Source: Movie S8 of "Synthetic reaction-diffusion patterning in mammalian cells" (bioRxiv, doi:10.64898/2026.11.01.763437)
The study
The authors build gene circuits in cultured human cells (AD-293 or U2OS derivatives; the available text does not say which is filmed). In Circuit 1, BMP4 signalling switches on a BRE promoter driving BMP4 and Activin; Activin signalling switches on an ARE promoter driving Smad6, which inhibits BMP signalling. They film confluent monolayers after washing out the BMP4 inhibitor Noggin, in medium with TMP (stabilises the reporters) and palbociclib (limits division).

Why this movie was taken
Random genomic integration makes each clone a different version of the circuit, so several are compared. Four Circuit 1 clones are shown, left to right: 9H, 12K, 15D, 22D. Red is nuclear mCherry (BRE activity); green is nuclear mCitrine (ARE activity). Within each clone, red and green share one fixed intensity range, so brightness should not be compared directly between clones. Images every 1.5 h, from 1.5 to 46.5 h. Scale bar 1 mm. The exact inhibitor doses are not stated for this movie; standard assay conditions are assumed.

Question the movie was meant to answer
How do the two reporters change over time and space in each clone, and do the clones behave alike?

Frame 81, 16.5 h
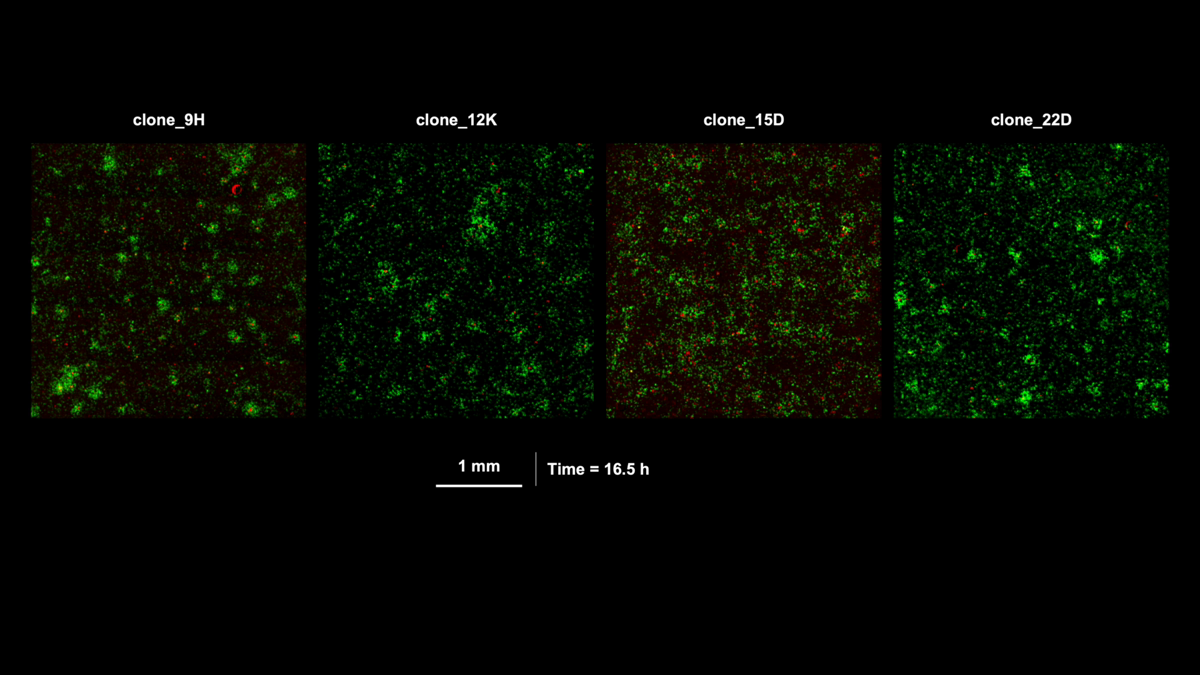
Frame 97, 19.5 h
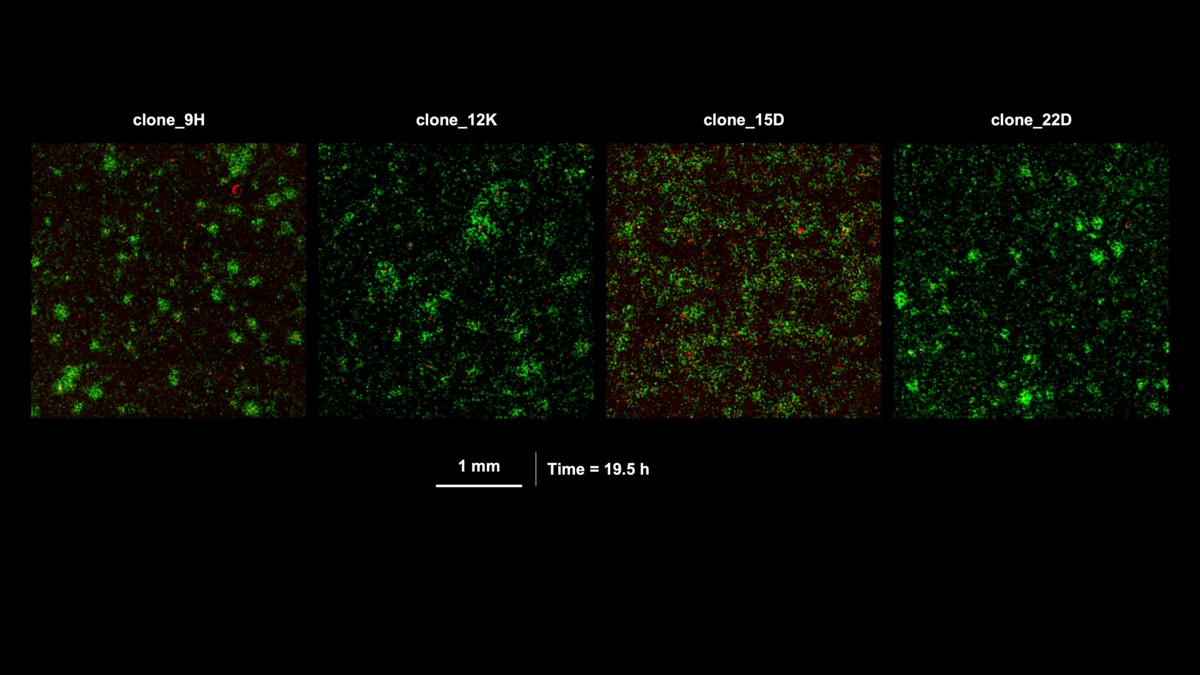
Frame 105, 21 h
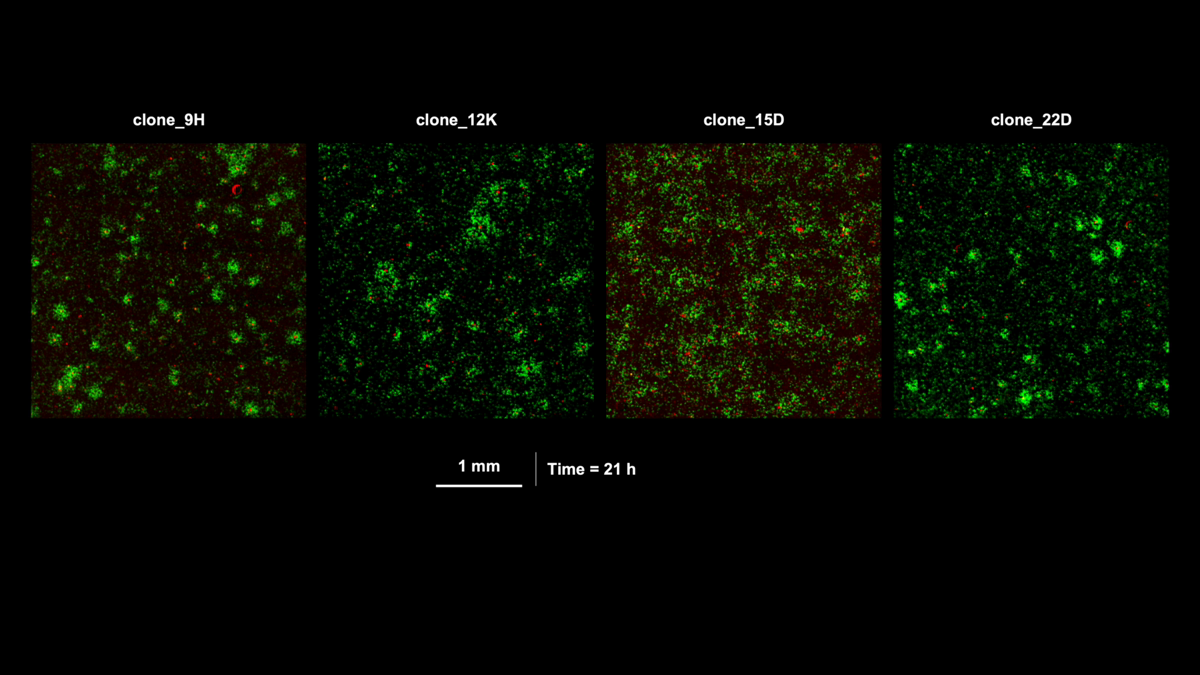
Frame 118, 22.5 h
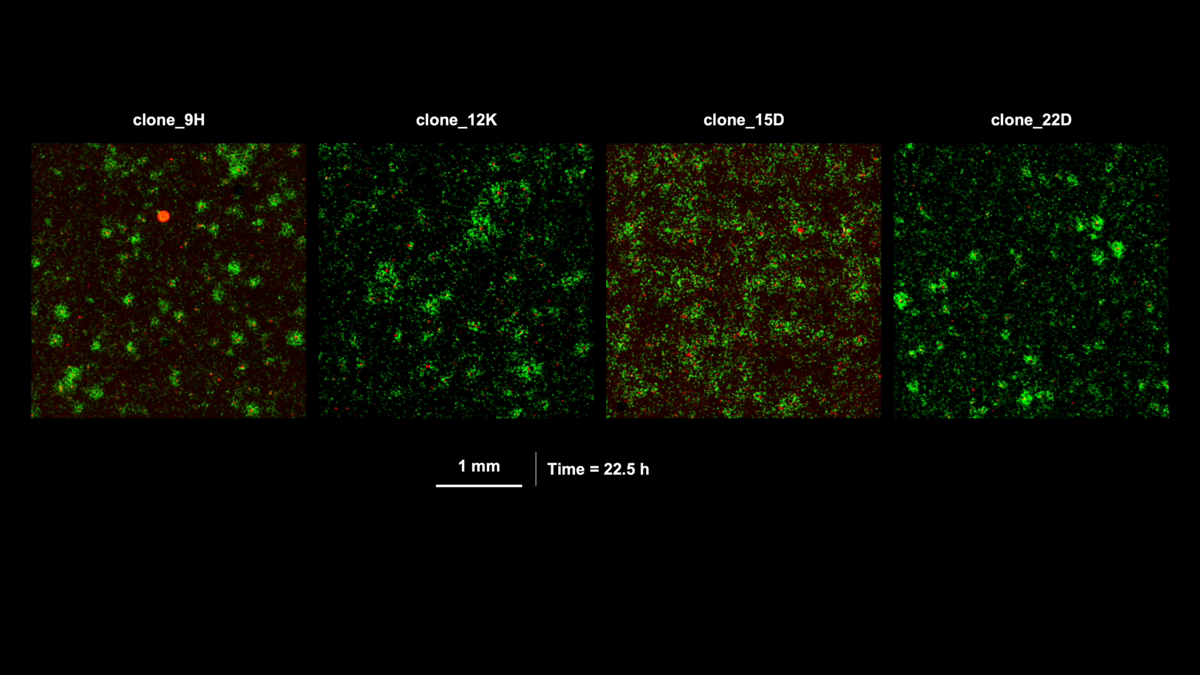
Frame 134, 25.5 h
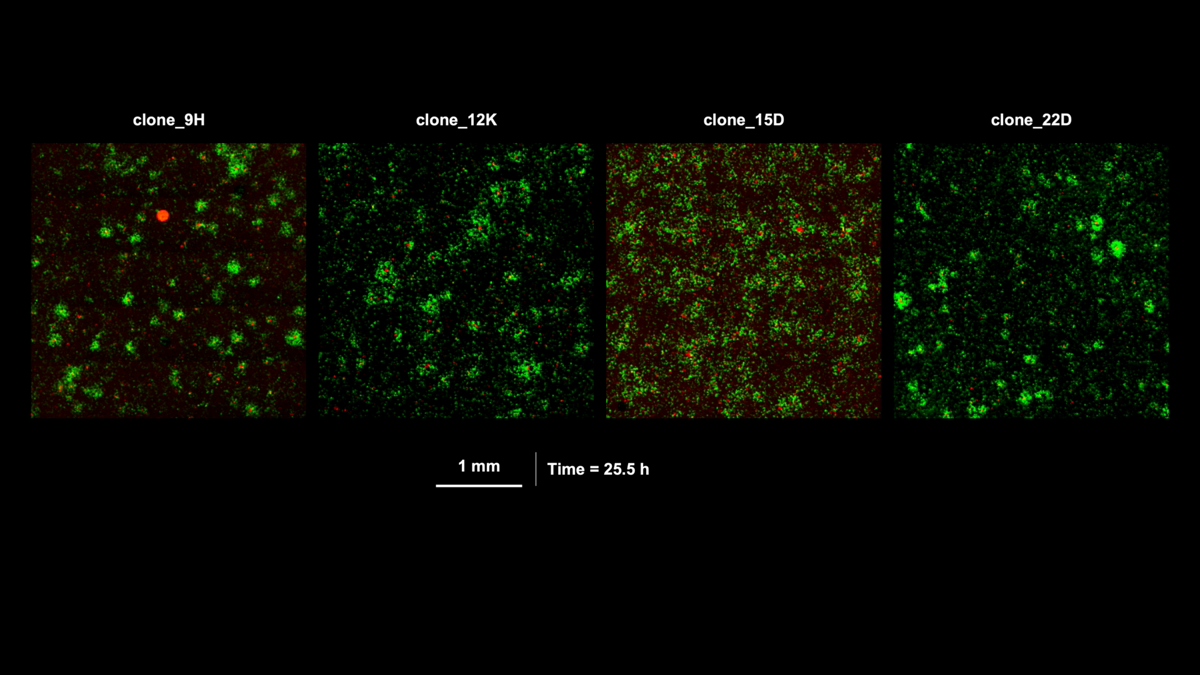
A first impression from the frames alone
Background ARE collapses across 22D while clusters intensify, as in competition or coarsening. Seen: nearly all cells carry scattered mCitrine by 9 to 16.5 h. This then falls progressively (by about 60% in the notes) until the clusters stand on an almost dark field, even though TMP stabilises the reporter. Patches do not spread as it falls. The published relay explains local rise but not a synchronous loss elsewhere. Inference: the early field may be a pulse from Activin-like ligand in fresh medium or from handling, later depleted. Alternatively, cells may adapt to Activin, or ligand may be depleted so that only cells next to a source stay above threshold. The last option would be a global sink that sharpens spots.

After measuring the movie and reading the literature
Early inhibitor signal fades everywhere except in clusters
In one filmed culture of an engineered cell clone, nearly the whole sheet first switches on its Activin reporter, then over about a day most of the sheet fades at every distance measured from the clusters while compact clusters keep brightening; the cause is untested, but an early sheet-wide signal that runs out fits best.

What cannot be tested comes first. No available movie shows 22D with inhibitors, an ARE reporter without the circuit, a medium change or Activin re-addition. The observation is measured; its cause is inferred.

In Circuit 1, Activin signalling turns on green mCitrine together with the BMP inhibitor Smad6. The design expects Activin from active domains to light their surroundings. In the one 22D field filmed, the surroundings light first and then go dark. Away from late clusters, green rises to 22.8 at 19.5 h and falls to 8.9 at 46.5 h, while clusters triple. Without using late clusters, the median ~110 um block halves and 59% of blocks fall by over 30%, though 24% rise. Contrary to a simple fall, the half of the field dimmest early on brightens, because later clusters form there. All 16 tiles darken while clusters brighten, which argues against bleaching or focus loss. Among 423 bright spots followed approximately, 73% dim by over 40%, with little displacement. Of four clones, 9H also falls clearly, 12K partly and 15D barely; in 9H and 12K this depends on the late mask.

Two parts of the first reading change. TMP does not freeze the reporter: its half-life is about 12 h, so ordinary turnover after production has nearly stopped explains the 16.5 h fading. Nor is local competition seen: five of five distance bins fall alike. A well-mixed sink remains possible.

An early Activin-like pulse gains indirect support from Movie S5. In five of five wells without A83-01, a broad field reaches similar brightness by 9 h whatever the DMH1 dose, then the field median falls 13-51%; at 30 nM A83-01, none of five falls by that measure, though four of five do with a late mask. By 18 h DMH1 does matter, so the BMP loop contributes. Movie S2, with Activin receptors blocked, stays nearly without green, and Movie S1 (22J) shows no fall. I favour an ambient receptor-level input that wanes (about 50%) over circuit overshoot (about 32%).

Fig. S14 shows the 22D stills, and the Supplement says domains became more pronounced; neither states nor plots the background loss. Fig. 2D concerns BRE domains. The nearest paper opened, PMC6679586, already reports Activin responses that fade without autocrine ligand. What remains is the spatial split within a synthetic sheet, and a caution that dark gaps need not mean lateral inhibition. An ARE-only line, or fresh medium at 30 h, would decide.

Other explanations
1. Circuit overshoot, ~32%: after Noggin removal all cells briefly make Activin, Smad6 silences BMP, and Activin drops outside winning clusters. For: it is the designed wiring; inferred far red production in 22D dips (0.25 to 0.11) then rises; later S5 background depends on DMH1. Against: weak DMH1 dependence at 9 h. Far red in 22D is ~12% of green and may be bleed-through.
2. Competition or a cluster-made sink, ~8%: against local versions, 5 of 5 distance bins fall alike. A well-mixed sink is not excluded. The flat 22D whole-field mean (22-24) fits it but clips slightly, and the mean rises in the other 3 clones.
3. Reporter-stability change such as TMP loss, ~4%: clusters and 15D hold or rise.
4. Bleaching, focus, illumination, ~3%: clusters brighten in the same images, 16 of 16 tiles fall; steps at 22.5 and 45 h exist but are small in 22D green (ratios 0.97-1.03 from 18 to 34.5 h). The 22D red jump at 45 h is unexplained.
5. Migration into clusters, ~2%: median displacement 36 um; regions >270 um away fall equally.
6. Cell loss or dilution, ~1%: not testable without a cell marker.

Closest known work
Nearest opened: PMC6679586 (keyword passages). Activin response is transient in HaCaT, likely for lack of autocrine signalling, and sustained in P19 by autocrine NODAL/GDF3; activin causes no refractory state, TGF-beta does. Same: a response fades unless cells make their own ligand. Differs: hours, phospho-SMAD blots, no space. What is left as new: the split in one sheet between a fading background and persistent clusters in a synthetic circuit.
PMC6303393 (keyword passages): Nodal-Lefty patterning in 293AD; in the activator-only circuit signal declines after 50-60 h, possibly from lack of fresh medium or luciferin. Differs: no background/cluster split in the passages read.
PMC13232235 (keyword passages): JAPI synthetic patterning from inactive cells; no broad transient in the passages read.
PMC6398983 (not opened, abstract only): Nodal targets follow rate of change; a lead only.

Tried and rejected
Late masks alone (biased), so block medians and percentiles were added. The early-low-half mask showed a rise, not a fall, in 22D (10.1 to 19.8) and end/peak near 1.0 in 9 of 10 S5 wells examined (0.78 in the tenth, a check prints the A83-01-free and 30 nM wells); it includes sites of later clusters, and I report it as contrary. The shared production dip across clones was dropped as support because of the step at 22.5 h. First S5 grid detection failed. 'Competition or coarsening' and the TMP paradox are not supported as stated.

